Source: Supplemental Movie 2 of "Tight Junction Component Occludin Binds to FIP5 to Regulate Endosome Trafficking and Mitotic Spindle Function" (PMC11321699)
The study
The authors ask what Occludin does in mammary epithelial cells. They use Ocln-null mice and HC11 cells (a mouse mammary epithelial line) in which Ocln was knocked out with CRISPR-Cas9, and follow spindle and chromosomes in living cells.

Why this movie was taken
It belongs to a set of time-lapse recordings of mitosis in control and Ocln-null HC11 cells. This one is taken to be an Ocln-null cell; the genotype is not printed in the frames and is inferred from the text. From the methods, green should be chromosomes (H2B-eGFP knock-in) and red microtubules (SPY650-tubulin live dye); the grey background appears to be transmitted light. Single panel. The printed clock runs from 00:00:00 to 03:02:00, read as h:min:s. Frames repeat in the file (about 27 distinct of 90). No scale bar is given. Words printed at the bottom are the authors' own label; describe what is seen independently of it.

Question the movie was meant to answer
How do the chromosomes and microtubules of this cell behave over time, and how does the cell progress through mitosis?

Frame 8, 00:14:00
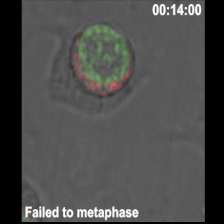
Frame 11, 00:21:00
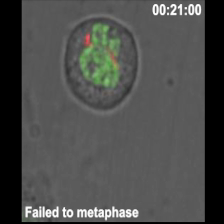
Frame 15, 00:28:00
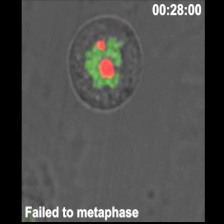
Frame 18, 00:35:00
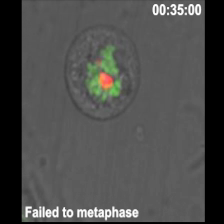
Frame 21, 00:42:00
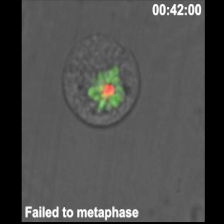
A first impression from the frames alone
The two tubulin structures start apart and seem to come together: spindle collapse rather than failure to separate. Seen in frames: at 00:21 a compact focus and a streak lie on opposite flanks of the chromosomes. By eye their spacing is about two fifths of the cell width. At 00:28 the two masses are about a third apart, at 00:35 about a quarter, and at 00:42 only one is visible. The notes say two become one but do not follow the spacing. Established knowledge: monopoles can arise from centrosomes that never separate, or from separated poles pulled back together when inward (dynein, kinesin-14) and outward (kinesin-5, cortical pulling) forces are unbalanced. Inference: the order seen here favours collapse after initial separation, which points to force balance or astral anchoring rather than prophase centrosome separation. The 00:21 streak may not be a pole, and rotation of the axis toward the viewer would shorten the projected spacing in the same way.

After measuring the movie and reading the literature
Two spindle poles seem to merge; cause unclear
In one cell lacking Occludin, two bright microtubule spots look closer together over about fifteen minutes and then only one is usually seen, but because the recording is flat and the visible signal depends on focus, it cannot tell a collapsing spindle from one tipping towards the viewer.

The deciding test cannot be run: without depth data or a centrosome marker, true pole distance is unknown. The claim concerns one cell, and its only fair repeat, the null cell in Movie 1 followed from before envelope breakdown, does not show it (0 of 1).

What is seen: at 00:28 two compact tubulin foci are clearly apart. Corrected for the squeezed frame, spacing is 0.40, 0.26 and 0.22 of the cell diameter over 00:21-00:35, then one focus remains at 00:42. The trend is real in projection, though one end depends on a weak streak and the other on a nearly vanished spot, and the axis turns 41 degrees in the image plane at the first step.

Against a simple merger: the upper spot fades in place, visible red drops 55% from 00:28 to 00:42, and at the one clear refocus (01:10) red returns to 85% of its 00:28 value as a rod with two peaks. Seven minutes later all red and most green are gone, and both later return. Visible signal therefore depends strongly on the plane. In Movie 1 a null cell with a bipolar spindle shows a single pole at 1 of 7 time points and then divides, and Movie 4 shows one focus in 4 of 15 time points between frames with several. A single focus in one frame is not proof of a monopole.

Against tilt or focus: even at the refocus the lobes are only 0.11 apart; a rigid spindle would have to tilt 65-74 degrees, beyond the roughly 50 degrees at most plotted in Figure 3J; and one focus is seen in 10 of 11 countable later time points, far more persistent than in Movie 1. Bright-field focus did not cleanly separate two-structure from one-structure frames, and I withdraw that earlier argument.

The paper counts cells failing to reach metaphase, reports more tilt and shorter astral microtubules (Figure 3) and shows what appears to be this cell without its clear two-structure frames. Figures 6, 7, S3 and S6 add no pole distance. Collapse after separation is known from ATAT1-depleted epithelial cells in 3D (PMC8394630); only a possible Occludin link would be new.

Judgement: tilt or focus 42%, collapse 35%, never properly separated 12%, lost fragment or extra pole 11%. The novel case also needs Occludin loss to be the cause, hence 25%. Centrosome-marked z-stacks in many control, null and rescued cells would settle it.

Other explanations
(1) True collapse after separation, about 35%. For: 0.40, 0.26, 0.22, later 0.11; single focus in 10 of 11 countable later time points; rosette with central tubulin; no normal metaphase seen; known after ATAT1 loss (PMC8394630). Against: n = 1; 0 of 1 fair test elsewhere; no z data; red not conserved; the spot fades; the axis turns 41 degrees.
(2) Poles never properly separated, the 00:21 streak being a bundle on the chromosome edge, about 12%. For: thin (12 x 2.7 px) and weak. Against: two compact foci at 00:28.
(3) The upper spot is a fragment or extra pole lost or absorbed, about 11%. For: area 92 against 264 px at 00:28; several foci in Movie 4. Against: sectioning gives the same asymmetry.
Bleaching alone is excluded because red recovers at 01:10 and 02:34-02:48. Repeated frames were removed (27 distinct).

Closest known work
PMC8394630 (opened) is nearest: in ATAT1-depleted LLCPK1 epithelial cells, separated centrosomes approach after envelope breakdown and monopolar, arrested spindles form, measured on 3D stacks (37 depleted, 49 control cells); mobile, tilted bipolar spindles are described too. Same: the order proposed here. Different: gene, marker, 3D evidence, numbers. Left as new: only a possible link to Occludin loss, resting on one flat movie. PMC12484294 (opened in part): ZO-2, another tight-junction protein, supports spindle and astral microtubules; cites occludin at centrosomes; no pole collapse in the passages read. Abstract only: PMC9393730 (Eg5 inhibition collapses RPE-1 spindles), PMC7262599 (centrosome separation is reversible), PMC5832872 (rosette is typical of early prometaphase).

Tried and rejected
My earlier claim that two-structure frames are all bright-ring and single-focus frames all dark-ring is withdrawn: with an ellipse-independent ring measure only 01:10 stands out. Scalar focus measures against red over eight time points: no correlation (Spearman -0.45, p = 0.26; 0.14, p = 0.74). Automatic segmentation failed on the black borders (a check boxes ignored); the ellipse fit was poor at 00:21. The peak counter overcounts in Movie 3 (2 peaks at 00:00, where one focus is seen; up to 7), so that movie is judged by eye. No search result showed pole collapse after Occludin loss.

